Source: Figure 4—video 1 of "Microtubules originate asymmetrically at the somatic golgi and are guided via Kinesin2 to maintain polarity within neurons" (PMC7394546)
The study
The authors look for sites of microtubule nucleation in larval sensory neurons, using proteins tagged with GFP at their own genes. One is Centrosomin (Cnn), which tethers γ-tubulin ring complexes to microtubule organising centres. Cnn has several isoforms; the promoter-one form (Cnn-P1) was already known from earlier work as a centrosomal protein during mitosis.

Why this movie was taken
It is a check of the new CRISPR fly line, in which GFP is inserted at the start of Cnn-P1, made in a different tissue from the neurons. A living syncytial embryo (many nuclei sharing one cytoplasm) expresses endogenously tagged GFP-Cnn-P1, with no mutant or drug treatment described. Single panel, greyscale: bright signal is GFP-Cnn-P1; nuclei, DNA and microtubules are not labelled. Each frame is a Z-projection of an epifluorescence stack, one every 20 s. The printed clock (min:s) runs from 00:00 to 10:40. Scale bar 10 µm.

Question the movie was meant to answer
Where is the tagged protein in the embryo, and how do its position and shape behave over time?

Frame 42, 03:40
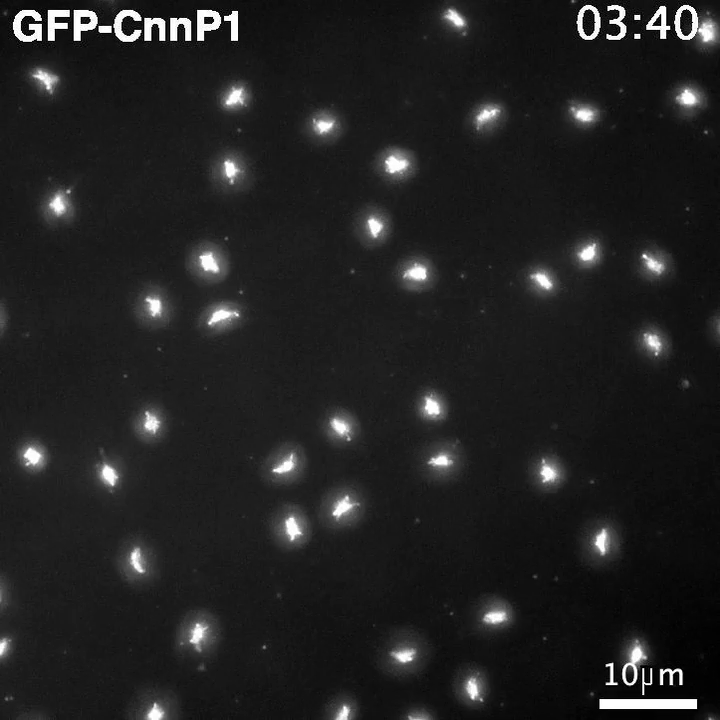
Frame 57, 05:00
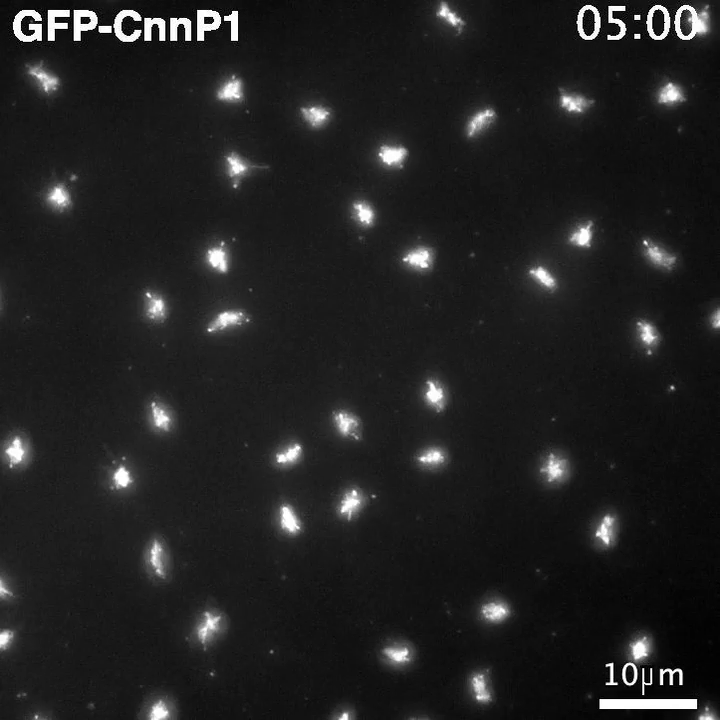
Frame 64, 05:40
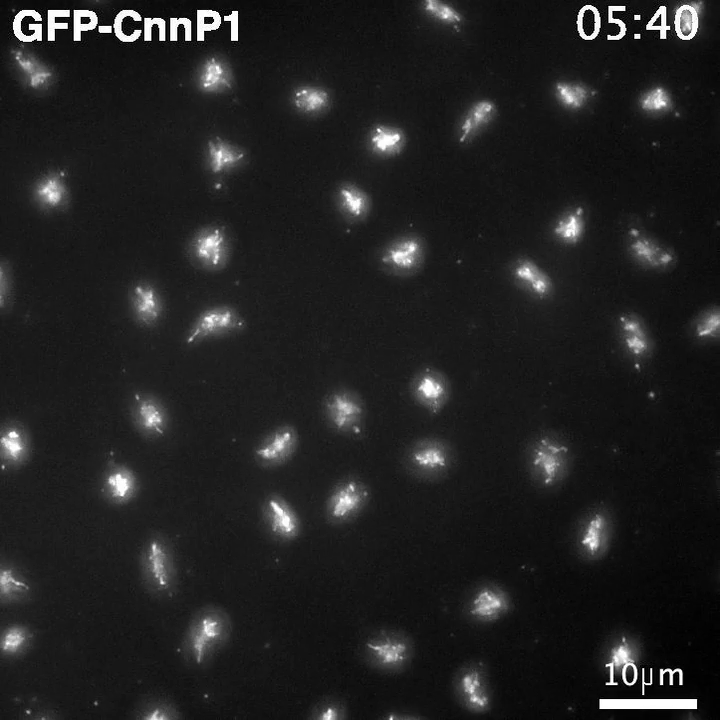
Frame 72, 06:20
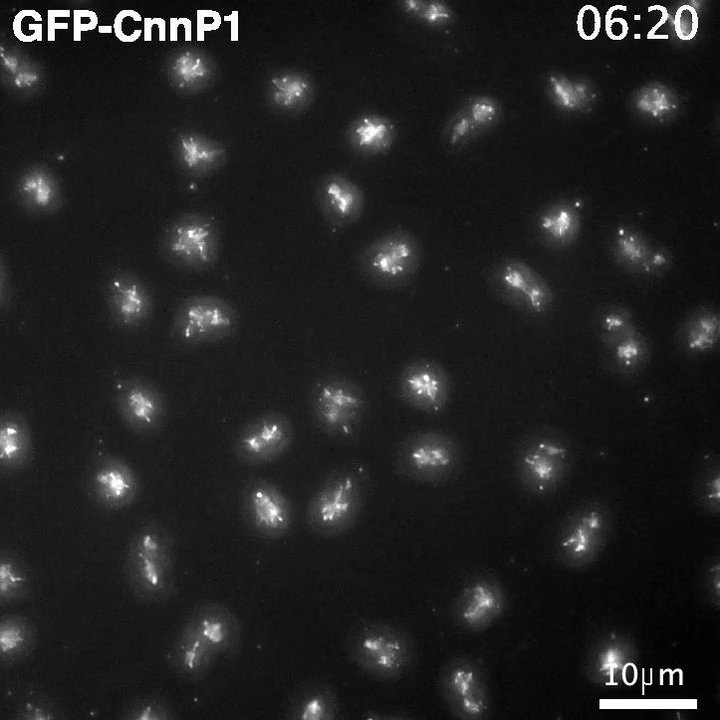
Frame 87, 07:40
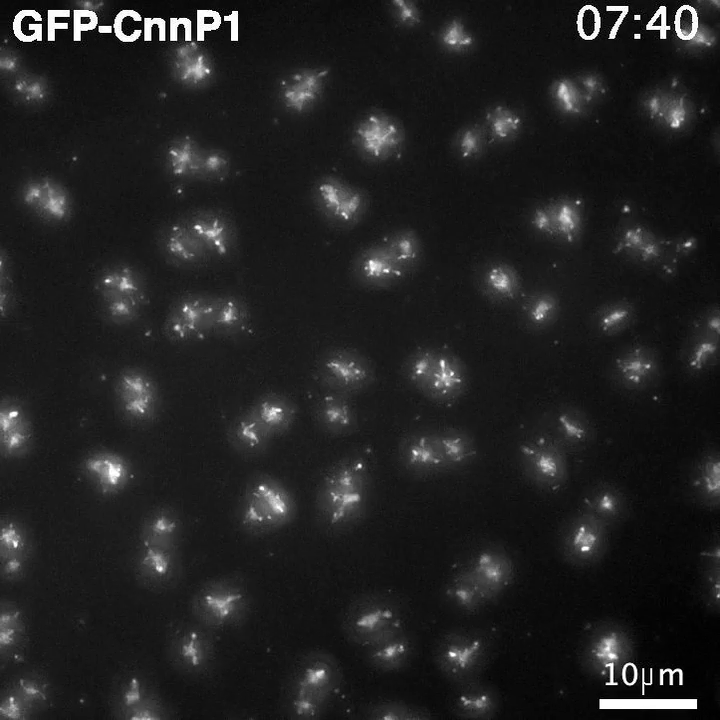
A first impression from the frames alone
The long axis of a Cnn scaffold in anaphase seems to predict the axis, and perhaps the order, of centrosome splitting minutes later. Seen: at 03:40-04:20 these scaffolds are elongated bars. The same bodies later part along about the same line: the two tilted bars on the right by about 06:20-07:00, the flat and upright crescents by about 08:00. The two right-hand bars are among the earliest splitters, while the scaffold that becomes the ring is stubbier in anaphase and is among the last to split. The notes link flattening and splitting only through the population average angle to the spindle. A match within single centrosomes would mean the split direction, and possibly its timing, is set before mitotic exit. Inference: centrioles may already be disengaging inside the scaffold, or the same astral pull may act throughout. The sample picked by eye is small.

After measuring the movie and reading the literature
Flatter centrosomes at anaphase split in two earlier
In one living fly embryo, 10 of the 11 most stretched spindle-pole centrosomes at anaphase were in the first 16 of 33 to appear divided in two minutes later, but the direction of that division was forecast just as well by the spindle's own direction, and tilt in depth could account for part of the timing.

At anaphase the Cnn scaffolds of this syncytial fly embryo flatten, and minutes later each divides in two. The first reader proposed, from a handful of bodies, that a scaffold's long axis forecasts the direction and perhaps the order of splitting. What cannot be tested here comes first: there is no centriole or microtubule marker, no perturbation, no raw depth stack and no second embryo. I followed 33 centrosomes through 33 real time points and checked the tracks by eye.

The named bodies behave as described: the two right-hand bars are 5th and 6th of 33 to split, within 3 degrees of their anaphase axis; the ring-former is stubby and 32nd.

The direction claim does not survive as something special to the bar. In 10 of 11 elongated scaffolds the split lay within 25 degrees of the bar, but it lay as close to the spindle-perpendicular in 8 of 8 that could be paired. Across 24 paired poles both predict equally (32 and 34 degrees, p = 0.62). Rounder scaffolds split in directions their shape does not foretell.

The order claim survives in these 33. Ten of the 11 most stretched were in the first 16, against 3 of the 13 roundest; 387 of 528 pairs are concordant; the correlation is -0.63, and -0.57 without the bodies that prompted it. Sister poles' split times are uncorrelated, and the more stretched sister went first in 9 of 11 spindles, which is suggestive only.

Several results pull the other way. Shape at 05:20 absorbs most of the prediction, so the stretch may simply be the split beginning. The thin axis predicts more steadily than the long one, and thin scaffolds are partly recognisable before anaphase. Stretched scaffolds also end farther apart, as a tilt in depth would give; scale-free timing (-0.54) argues against tilt as the whole story, but with speed, final separation and early thinness removed together the link is not significant. Saturation contributes.

My inferred reading is mechanical: astral forces flatten weakening scaffolds, and those that yield more part sooner. The nearest paper opened shows in worms that reduced cortical force delays centriole separation; worm scaffolds also flatten under force. What is left as new is the ranking among individual centrosomes of one untreated embryo. The source paper calls the M-phase signal 'rounded' and reports none of this. A tag can alter flattening in worms. Replicate embryos with Asl or Sas-6 and full stacks would decide.

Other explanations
1. Shared spindle axis explains DIRECTION (accepted, about 85%). The split was within 25 deg of the spindle-perpendicular in 8 of 8 paired scaffolds with AR >= 1.6; over 24 paired poles it predicts as well as the bar (34 vs 32 deg, Wilcoxon p = 0.62; bootstrap CI of the difference -0.08 to 0.19). Against: shuffled bar deviations give a marginal extra signal (p = 0.045-0.049), and the bar was closer in 13 of 24 (5 of 8, 6 of 6, 2 of 10 by falling AR class), near even overall. It cannot explain order, as sisters share the axis.

2. Centrioles already parting inside the scaffold, so the bar is an early split. For: collinearity; shape persistence from 05:20 absorbs most prediction. Against: bars follow the spindle closely while rounder scaffolds split in other directions. Needs Asl or Sas-6. About 25%; compatible with the main reading.

3. Projection: bars tilted in depth look round and their splits look late. For: Z-projected epifluorescence; AR correlates with separation 80 s after splitting (0.36, p = 0.04) and with final separation (0.45); late splitters part more slowly (-0.56) and end closer (-0.77, partly because they had less time). Against: half-maximum time, which a constant tilt does not change, still gives -0.54; AR vs speed not significant (0.25, p = 0.16); AR survives control for speed (-0.61) or final separation (-0.50) singly; round scaffolds are thicker (1.93 vs 1.56 um, partly definitional). About 20% as main cause; needs the stack.

4. Saturation, size or focus. For: saturated area correlates with AR (-0.58) and split time (0.52). Against: holds in the less saturated 04:40 frame (-0.57 to -0.68), though that frame is partly out of focus, and after controlling intensity, saturation, sharpness, crowding and position, weaker (-0.41, p = 0.018). About 10%.

5. Squashing between neighbouring poles: bar vs neighbour-perpendicular 49 deg, chance; neighbour distance vs AR 0.06. Rejected.

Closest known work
Nearest: PMC6684319 (opened at passages), C. elegans. Lowering cortical force (gpr-1/2 RNAi) delays centriole separation; raising it (csnk-1) does not change timing. Same: force on a disassembling scaffold linked to separation time. Differs: compares treatments, no per-centrosome shape-to-timing test in the passages read, no fly. Left as new: within one untreated embryo, individual scaffold shape at anaphase ranks split order, with sister poles uncorrelated.

PMC3722485 (opened), C. elegans: centrioles separate in anaphase as the PCM is torn apart by cortical pulling. No shape predictor in the part read.

PMC5829501 (opened at passages), C. elegans: posterior PCM deforms along the embryo's short axis, anterior isotropically; nocodazole rounds it up. Same flattening; no split order in the passages read.

PMC7147112 (opened at passages): PCM weakens at anaphase; likens this to fly flares (citing Megraw 2002, not opened).

PMC13643532 (opened in part): anaphase flattening across species, role unknown; GFP tags on SPD-5 can block it, so a tag may alter stretch.

PMC8767211 (opened at passages), fly embryo: mother centriole points along Z, daughter biased towards the future spindle axis. Relevant geometry; no Cnn bar or split order.

PMC9210305 (opened at passages), fly embryo: timing of centrosome separation with GFP-Cnn; no link to anaphase shape.

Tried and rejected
A first mixture fit returned no output and was rerun at half resolution. Alternative split thresholds, baseline-corrected (rho -0.52 to -0.56) and half-maximum times and a valley criterion agree. Leave-one-out -0.60 to -0.71; interior only -0.56, n = 29. Shape thresholds, binary or weighted, agree at 03:40-04:40; at 03:00-03:20 the link is weaker and lost at high thresholds (down to -0.19, p = 0.29); high thresholds could not be run on the dim 04:40 frame. Neighbour squashing, anaphase timing, position (x: -0.34, p = 0.054), intensity and sharpness do not explain the order. In 11 paired scaffolds with AR >= 1.5 the bar beat the spindle-perpendicular in 8, deviations uncorrelated (0.44, p = 0.18). 'Bar axis predicts split axis beyond the spindle' was dropped. Many tests on one embryo, centrosomes treated as independent; the AR-order test was set in advance by the first reader, on some of the same bodies, hence the n = 28 rerun.

